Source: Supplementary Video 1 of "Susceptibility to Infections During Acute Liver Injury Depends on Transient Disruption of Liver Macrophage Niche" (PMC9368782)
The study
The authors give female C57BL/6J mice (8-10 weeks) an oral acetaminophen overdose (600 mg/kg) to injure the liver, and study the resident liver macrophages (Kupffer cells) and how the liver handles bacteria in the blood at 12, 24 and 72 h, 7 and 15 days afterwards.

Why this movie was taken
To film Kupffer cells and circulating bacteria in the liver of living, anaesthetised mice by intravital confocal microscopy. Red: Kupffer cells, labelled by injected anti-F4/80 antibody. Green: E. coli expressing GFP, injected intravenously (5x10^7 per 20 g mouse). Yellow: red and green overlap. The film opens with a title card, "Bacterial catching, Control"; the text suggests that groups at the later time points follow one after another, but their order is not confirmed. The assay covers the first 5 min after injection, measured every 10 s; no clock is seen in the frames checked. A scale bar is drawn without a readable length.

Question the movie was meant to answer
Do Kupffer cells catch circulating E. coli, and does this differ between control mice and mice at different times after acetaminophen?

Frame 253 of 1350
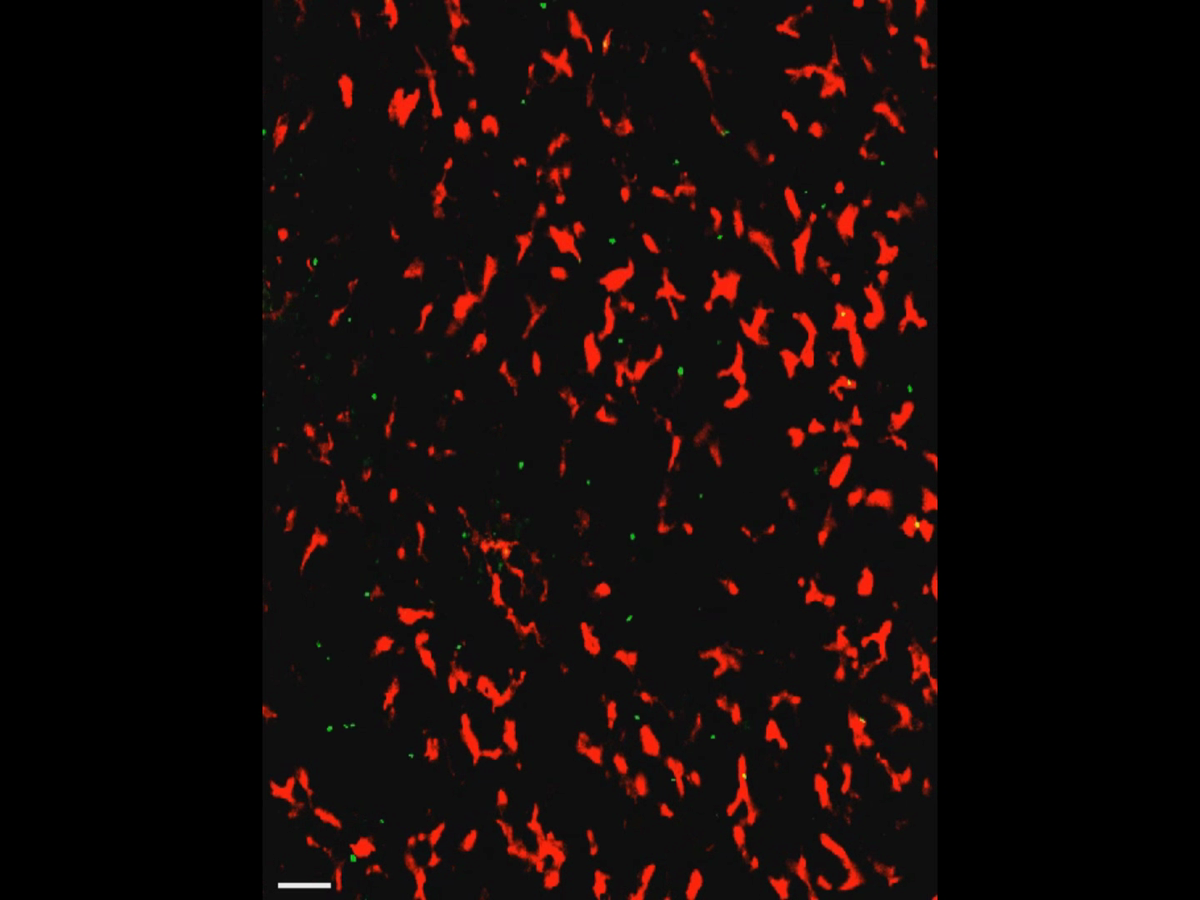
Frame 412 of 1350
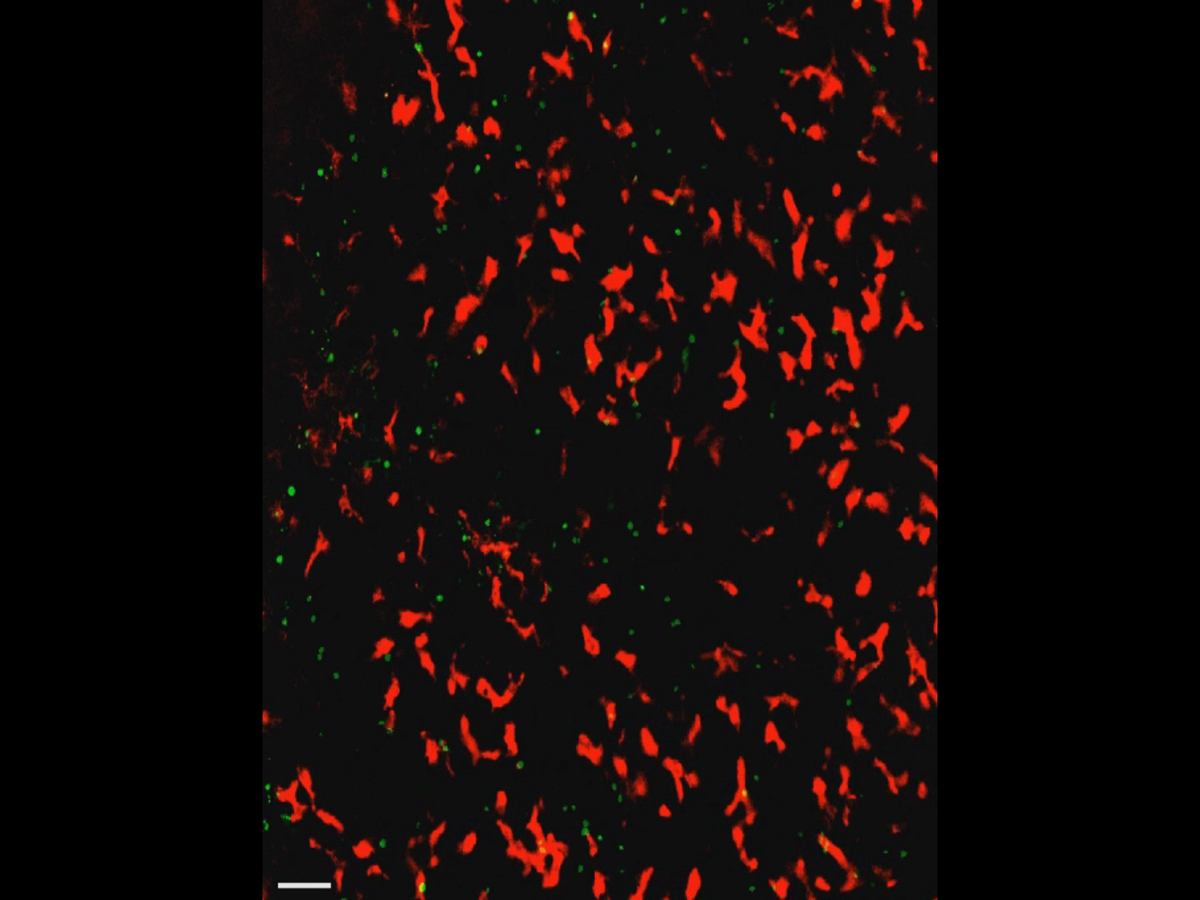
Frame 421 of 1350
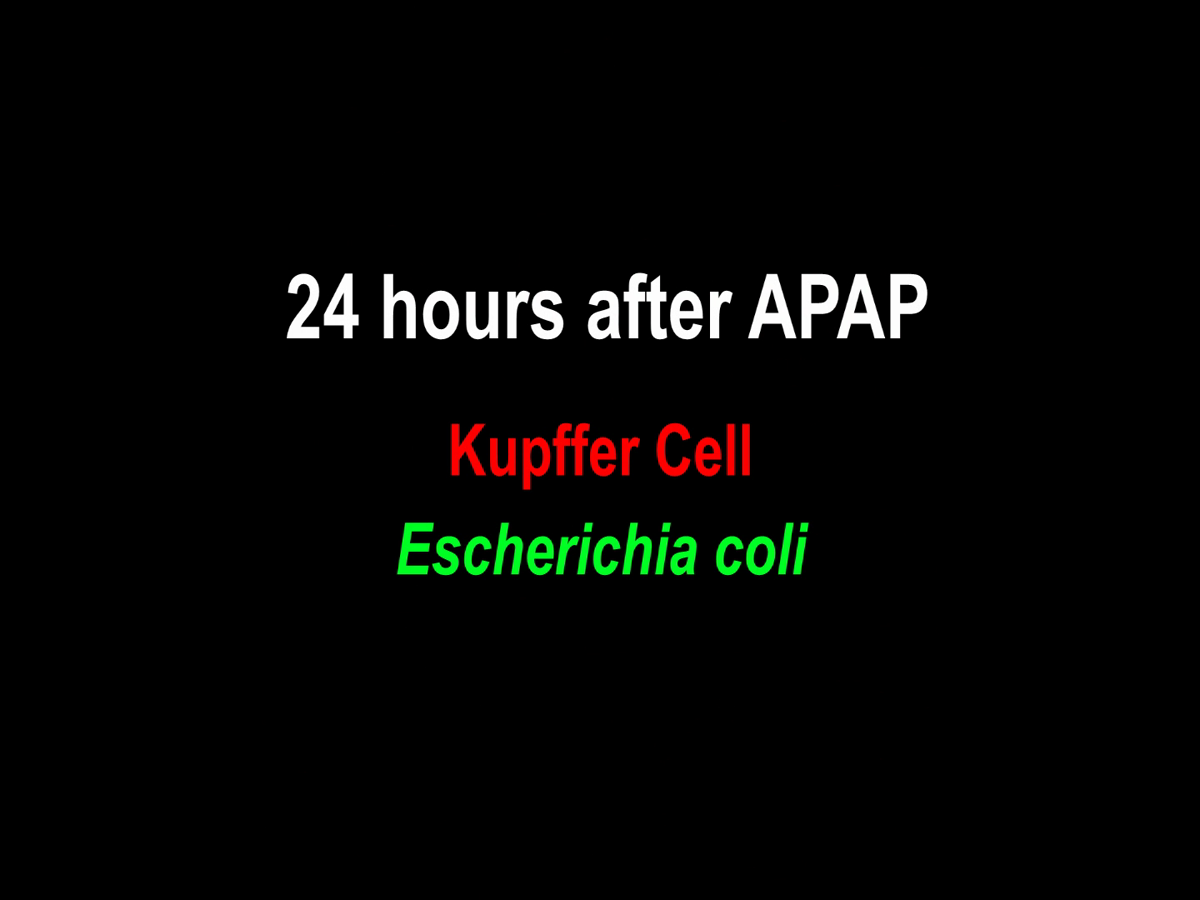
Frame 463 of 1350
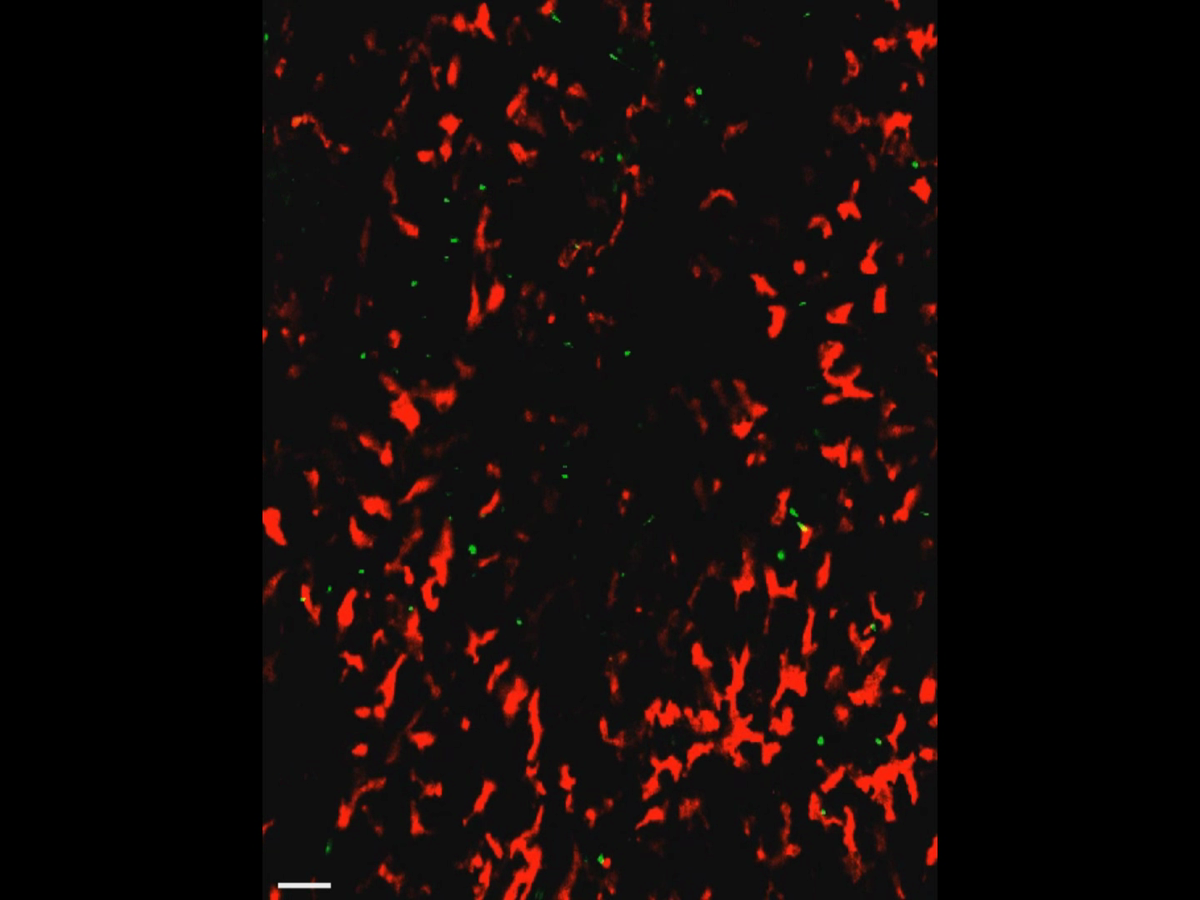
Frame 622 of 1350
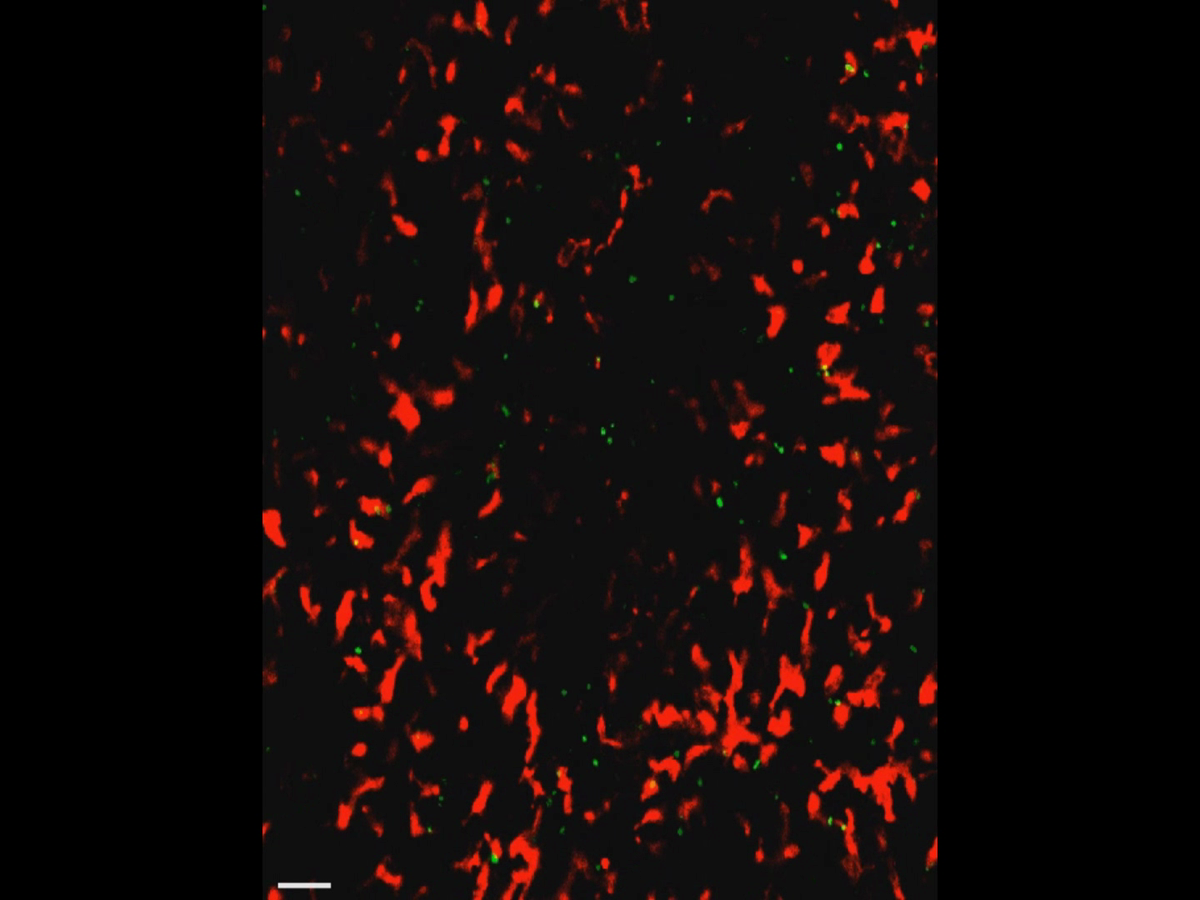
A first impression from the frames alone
Kupffer cells are present and perfused after acetaminophen but rarely retain bacteria; presence and capture separate. In frames: many F4/80-positive cells stay in place and E. coli appear throughout the tissue, yet only about a fifth of visible bacteria lie on macrophages, against about two thirds in control; F4/80 area falls by only a quarter to a third. Established: CRIg binding needs complement, which hepatocytes make, and shear affects capture. Inference: the fault is in binding (receptors, opsonins or local shear) rather than in macrophage number. Some decline is what the study set out to test; the new part is that it exceeds what cell loss explains.

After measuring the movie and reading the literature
Surviving liver macrophages hold few bacteria after acetaminophen
In one filmed mouse each at 12 and 24 hours after an acetaminophen overdose, the liver macrophages that remain hold far fewer passing bacteria than in a control mouse, a result the source paper already plots per macrophage; the cause is not shown.

First, what is not shown. Nothing in these movies measures receptors, opsonins, flow, viability or debris in the macrophages, and each group is one field of one mouse. The proposed cause, faulty binding, stays untested.

The observation itself holds. In a healthy liver, Kupffer cells sit in the sinusoids and seize passing bacteria. In one late control frame 108 of 142 bacteria lay on F4/80 cells; at 12 h after acetaminophen 28 of 123 did, and at 24 h 24 of 83; at 72 h 124 of 148. Chance alone would give 24% in control, 17% at 12 h and 16% at 24 h, so injured livers are near chance but still above it. Counting each event once, bacteria first seen on a cell stayed in 129 of 320 cases in control, 22 of 224 at 12 h and 18 of 156 at 24 h. Off the cells the figures were 33 of 446, 87 of 793 and 36 of 597. At 12 h, then, the cells showed no measurable extra hold; at 24 h a small one remained. Of cells touched by a bacterium, 60 of 120 ever held one in control, 22 of 131 at 12 h and 17 of 113 at 24 h.

Artefacts do not explain this. Synthetic green spots on saturated red were found 92-100% of the time and drift was small. Video 2 repeats it in 3D, possibly in the same mice. The injured clips were exported differently, with dimmer green, which remains a caveat.

The interpretation is partly supported. F4/80 area fell by 30-35%, less than holding did, so a per-cell failure is likely. But the paper counts a fall to about 45% of control cells, so number matters too. "Perfused" is not established: at 12 h, touched cells (131) lie at the edge of what scattered bacteria would give (108-130.5), and vessels are disrupted. Dying cells alone are unlikely, since about 78-88% of F4/80 cells are live by dye.

The source paper already has the result. Figure 7B-E plots the percentage of Kupffer cells with bacteria and bacteria per positive cell, in at least six mice per group; Figure 5F plots displacement; the discussion names the failure of remaining cells and suggests debris. A 2021 study argued for a qualitative Kupffer cell defect after acetaminophen, at 72 h, and tied it to PD-1; the source sees recovery by then.

What is left is the 12 h dwell comparison, in one field. Serum transfer, CRIg staining and a flow tracer would be needed to make more of it.

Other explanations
Contributors can coexist, so the figures do not sum to 1.
1. Cell loss alone: about 5%. Per-cell measures fall too. It contributes: clodronate depletion raises blood bacteria.
2. Display or colour artefact: about 5%. Against: synthetic recall, thresholds, Video 2. For: different export settings.
3. Poor perfusion or lost contact of remaining cells as main cause: about 15%. For: CD31 vasculature disrupted at 12-24 h; contacts at 12 h near chance. Against: bacteria are seen throughout, and touched cells are not fewer than chance (24 h 113 against 93, 82-105). No flow tracer.
4. Dying cells still bearing F4/80 as main cause: about 10%. For: Annexin V, PI and caspase-3 rise. Against: Figure 3A still shows about 78% (12 h) and 88% (24 h) of F4/80 cells live by these dyes, and caspase-3-positive cells are about 3% and 7%, too few for a threefold fall. Sorted survivors may differ from cells in place.
5. Cells busy with necrotic debris: about 25%. The authors suggest it; untested.
6. Opsonin or CRIg loss, or altered shear: about 25% together; untested. Complement C1q and C3b deposit on necrotic liver (abstract and passages), but no link to bacterial capture was shown there.
7. PD-1-like suppression: about 10% at 12-24 h; shown by others at 72 h.

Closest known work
PMC9368782 (source, opened): same observation, per cell, more mice.
PMC7880414 (opened in passages): acetaminophen mice, E. coli, intravital imaging; Kupffer numbers like control yet fewer E. coli captured, "a qualitative defect in KC phagocytosis rather than a quantitative deficiency"; PD-1 loss or blockade restores it. Same: presence and capture separate. Differs: 72 h, 20 min after bacteria, 250 mg/kg. The two disagree at 72 h: the source shows capture recovered.
PMC11696981 (opened in passages): complement on necrotic liver and debris uptake; no bacterial capture in those passages.
PMC13119966 (word search only, no match for acetaminophen): CRIg review.
PMC6783440 (abstract only): C3 and CRIg in capture of Cryptococcus by Kupffer cells.
Left as new: only the on-cell against off-cell dwell comparison at 12 h, in one field.

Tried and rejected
Colour masking: rejected by synthetic spots. Threshold dependence: rejected in the main, except few-spot 24 h values. Drift: rejected for control, 12 h and 24 h. Chance overlap as the whole cause: rejected. Injured livers simply hold fewer bacteria: false at 12 h (127 against 140), partly true at 24 h (60). My earlier argument that visits show good perfusion: withdrawn, since 12 h visits lie at the edge of chance. My earlier dwell figures counted one bacterium many times; replaced by single events. First section trim failed on fade frames and was redone.

